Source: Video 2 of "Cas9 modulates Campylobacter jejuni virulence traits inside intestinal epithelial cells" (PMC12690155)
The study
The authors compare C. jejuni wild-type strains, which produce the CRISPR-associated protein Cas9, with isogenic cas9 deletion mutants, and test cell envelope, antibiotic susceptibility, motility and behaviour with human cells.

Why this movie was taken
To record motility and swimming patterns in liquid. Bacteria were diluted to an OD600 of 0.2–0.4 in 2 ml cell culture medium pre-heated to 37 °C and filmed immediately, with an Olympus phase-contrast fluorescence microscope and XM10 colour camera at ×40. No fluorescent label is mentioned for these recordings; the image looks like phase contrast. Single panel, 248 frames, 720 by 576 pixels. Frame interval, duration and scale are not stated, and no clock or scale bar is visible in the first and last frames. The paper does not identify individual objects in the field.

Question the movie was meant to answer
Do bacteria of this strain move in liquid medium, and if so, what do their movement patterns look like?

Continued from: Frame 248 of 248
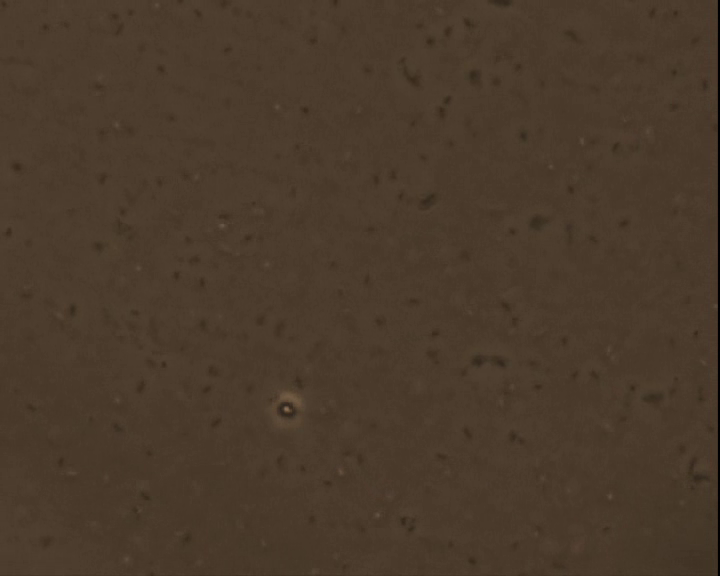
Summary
*Campylobacter jejuni*, probably GB11 lacking cas9, swims in this liquid medium as a mixed population. From other work, rotary motors drive flagella usually found at both poles; the trailing filament pushes, the leading one may wrap around the helical body, and motor switching swaps these roles [PMC7332011]. Filaments are not resolved here, so flagellar thrust is inferred from cell paths.

One short cell closed a tight loop within frames 2–17, neighbours diverged by frames 7–39, and another ran more than ten of its lengths by frame 57. A long rod slid into the haloed body and probably backed out (86–99), left along a curve (101–119), reversed (126), halted (144–158) and reversed again (159–168). A second rod went back and forth along its axis while changing depth (174–215). A short cell beside the haloed body stayed in place but spun. Meanwhile the chain core and several dark bodies stayed fixed, many short cells only jiggled, and three crept together (119–144), so some motion is passive.

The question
Yes: many cells swim actively. Closed loops, runs back along one axis and a lack of shared heading beyond about five cell lengths rule out one current or Brownian motion as the main cause. Of cells that could be followed for at least 25 frames, roughly half kept moving along paths, at about 0.2 short-cell lengths per frame. In the same study's NCTC11168 recordings, cells followed the same way almost all just jiggle.

Patterns include straight runs, curves and circles in both senses, near-halts and reversals. If this is the mutant, Cas9 is not essential for swimming or reversing. Movie 1, probably the GB11 wild type, shows the same patterns and a similar run speed, with a smaller moving share; one movie each cannot rank them. Without a frame interval and scale, true speeds cannot be given.

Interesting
1. Long rods reverse without turning round (frames 126 and 159 in one, 177–211 in another). This fits motor switching, with the two flagella exchanging roles. Confidence is high for the reversals, moderate for the mechanism. The first followed contact with a short cell, perhaps by chance. Fast imaging with labelled flagella, plus a chemotaxis mutant (ΔcheY), would test it.

2. A short cell beside the haloed body turns in place throughout, about five turns in one sense between frames 30 and 98, then irregularly, with a stall near 169–201. It is probably tethered by a pole or flagellum and turned by a working motor. Confidence is high for rotation, moderate for tethering. Higher magnification and a paralysed-motor mutant would help.

3. Long rods, more than twice the usual length, swim among short cells. One moved as a single stiff body from about frame 39 to 182, so it is an elongated cell or firmly joined pair, whereas other long outlines were overlaps (167–174, 226–228, 236–240). Confidence is moderate. Membrane and DNA staining, with length measurements in wild type and mutant, would show which, and whether length affects swimming.

